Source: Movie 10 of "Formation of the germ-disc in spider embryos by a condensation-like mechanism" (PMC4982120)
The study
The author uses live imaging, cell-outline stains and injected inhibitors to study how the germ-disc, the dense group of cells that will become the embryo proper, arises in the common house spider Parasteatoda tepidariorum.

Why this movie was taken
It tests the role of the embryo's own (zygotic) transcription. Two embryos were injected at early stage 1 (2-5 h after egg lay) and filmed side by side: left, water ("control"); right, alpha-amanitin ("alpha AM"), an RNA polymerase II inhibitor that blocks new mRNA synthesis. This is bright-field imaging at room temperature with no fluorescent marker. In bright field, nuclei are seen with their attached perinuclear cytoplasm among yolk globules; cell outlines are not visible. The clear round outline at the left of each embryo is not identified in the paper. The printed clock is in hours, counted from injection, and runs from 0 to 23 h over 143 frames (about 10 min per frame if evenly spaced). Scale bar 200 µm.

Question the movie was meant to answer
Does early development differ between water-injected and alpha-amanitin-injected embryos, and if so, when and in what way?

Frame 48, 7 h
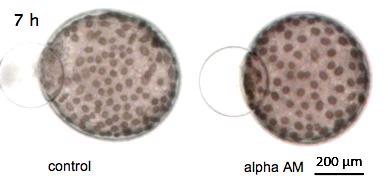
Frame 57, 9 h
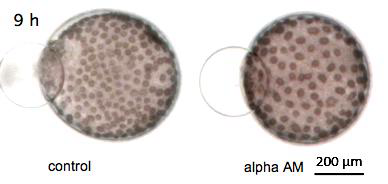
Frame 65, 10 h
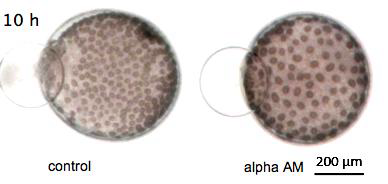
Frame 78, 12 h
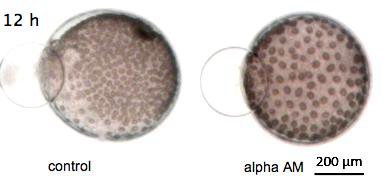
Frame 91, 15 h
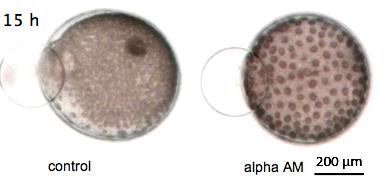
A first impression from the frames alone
Treated cells pass the density at which the control began gathering, but stay evenly spread. Frames and earlier counts: in a matched central area the treated embryo rises from about 25 islands at 8 h to about 40 at 23 h, above the control's roughly 35 at 8 h, yet forms no bare zone, clump or sheet. Inference: cell number or density alone does not trigger gathering. A transcript-dependent change in adhesion, motility or polarity may be needed as well. This separates the division defect from the gathering defect, though only one side of one embryo is seen.

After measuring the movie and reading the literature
Blocked embryo keeps dividing, but does not gather
One spider embryo treated to block new transcripts kept dividing slowly and stayed evenly spread, and its crowding overlapped that of a normal embryo's first visible rearrangements, though not the higher crowding at which gathering could be measured.

The key test is only partly passed. The treated embryo ends at 49 islands per central cap; the sister control at 50 islands (frames 49-51) has no measurable polarity or convergence yet. Its gathering becomes measurable at 56 to about 80 islands. So the treated embryo passes the density of the first changes visible by eye (42-44 islands, frames 41-48), but not that of measured gathering. Two other countable controls split: Movie 1 clumps at 43-44, Movie 2 only above about 60.

A spider embryo first forms an even layer of large cells, then condenses most of them into a dense germ-disc. This movie asks whether that needs new transcription. Seen here, in one embryo and on one face, the treated layer becomes 1.7 times denser over about 15 h and remains regular. Of 22 birth events, 12 are clear splits, 4 ambiguous and 6 hidden by the droplet; from frame 92 on only 1 of 9 is clear. Island size falls while total island area stays flat. Brightness polarity stays at or below 12, against 40 in the control by frame 65. Some signals point the other way: a brief convergence at frames 44-50 that then reverses, weak later convergence, and slight one-sided darkening.

What is inferred is that crowding is not enough and a transcript-dependent step is required. The control leaves this density range within about 1.5 h and condenses, while the treated embryo stays in it for about 6 h. A slightly higher threshold, lateness, toxicity or events on the hidden face are not excluded. Adhesion, motility and polarity are untested, as is loss of transcription in this embryo: the paper's check is one gene in three pools of embryos selected for arrest.

The source paper already holds most of the idea. It reports that transcription is needed in most embryos of four cocoons, that treated cells have the size of those just before disc formation, that the disc is not triggered by extra division, and that colchicine-treated embryos form a disc with 15 instead of 27 cells per box. Colchicine was given at stage 3, so it is not a clean test before transcription starts. In Drosophila, early-arrested embryos also begin gastrulation with too few nuclei.

What is left as new is small: the 'arrested' embryo is still dividing, about 0.7 of a round, uncounted in Fig. 5a. Whole-embryo nuclear counts in several treated and untreated embryos, with membranes stained, would decide whether the threshold was truly passed.

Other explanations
1. Density threshold not reached (needs about 55-60 or more). For: Movie 2; sister-control dipole and convergence. Against: Movie 1; colchicine discs. About 30%.
2. Density reached too late, competence lost, or drug toxicity. For: 8 h or more behind; toxicity cannot be separated here. Against: embryos reported alive when controls reach stage 8 (Fig. S4). Could coexist with the main reading; about 30% as a contributor.
3. Gathering on the unseen face, or a weak aborted start. For: dipole to 12, right-edge darkening, transient convergence at frames 44-50. Against: the visible face gains islands; convergence reverses. About 10%.
4. Rise due to influx or shrinkage only. Against: 12 of 22 clear splits, none seen to be influx, flat total island area, about 7% convergence. Below 5%; late frames less certain.
5. Nuclear division without cytokinesis. For: outlines not visible. Against: Fig. 5d shows a cellular blastoderm, one embryo and time. About 10%.

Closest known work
Nearest: PMC4982120 (source; opened, passages): same drug and embryos, no disc, cell size of just-before-disc embryos, plus disc formation with about half the cells per box after colchicine. Left as new: slow division continues in one 'arrested' embryo, with a count over time.
PMC9535882 (opened, passages): same species; about 300 cells at early stage 3; fuchi knockdown starts the density shift, then reverses it. Differs: start intact there.
PMC7608951 (opened, passages): Drosophila arrested early still transcribe and begin gastrulation; the converse manipulation, same kind of uncoupling.
PMC7082966 (opened): no amanitin passage returned. PMC3616919: search abstract only.

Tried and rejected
Single-scale counts: a small scale splits islands (treated frame 48: 46 versus 37 in 0.7 R), so settings were varied. Gap ratio flags the control only at frame 61, so 'no gap' is weak evidence. Edge-radius profile gave a constant 65.5 and missed a visible gap; discarded. Convergence sees the control only from frames 56-62, so it cannot confirm an earlier onset. Neighbour pair-distance change did not separate the embryos (control -0.016±0.131 SD at 56-62). Automatic births are not a division count: 10 of 22 were ambiguous or unscorable, and some were flagged well before the split. Movie 8 rejected for its view. The paper's 64/128-cell figures do not match my extrapolations (294-416), so no absolute totals are claimed.

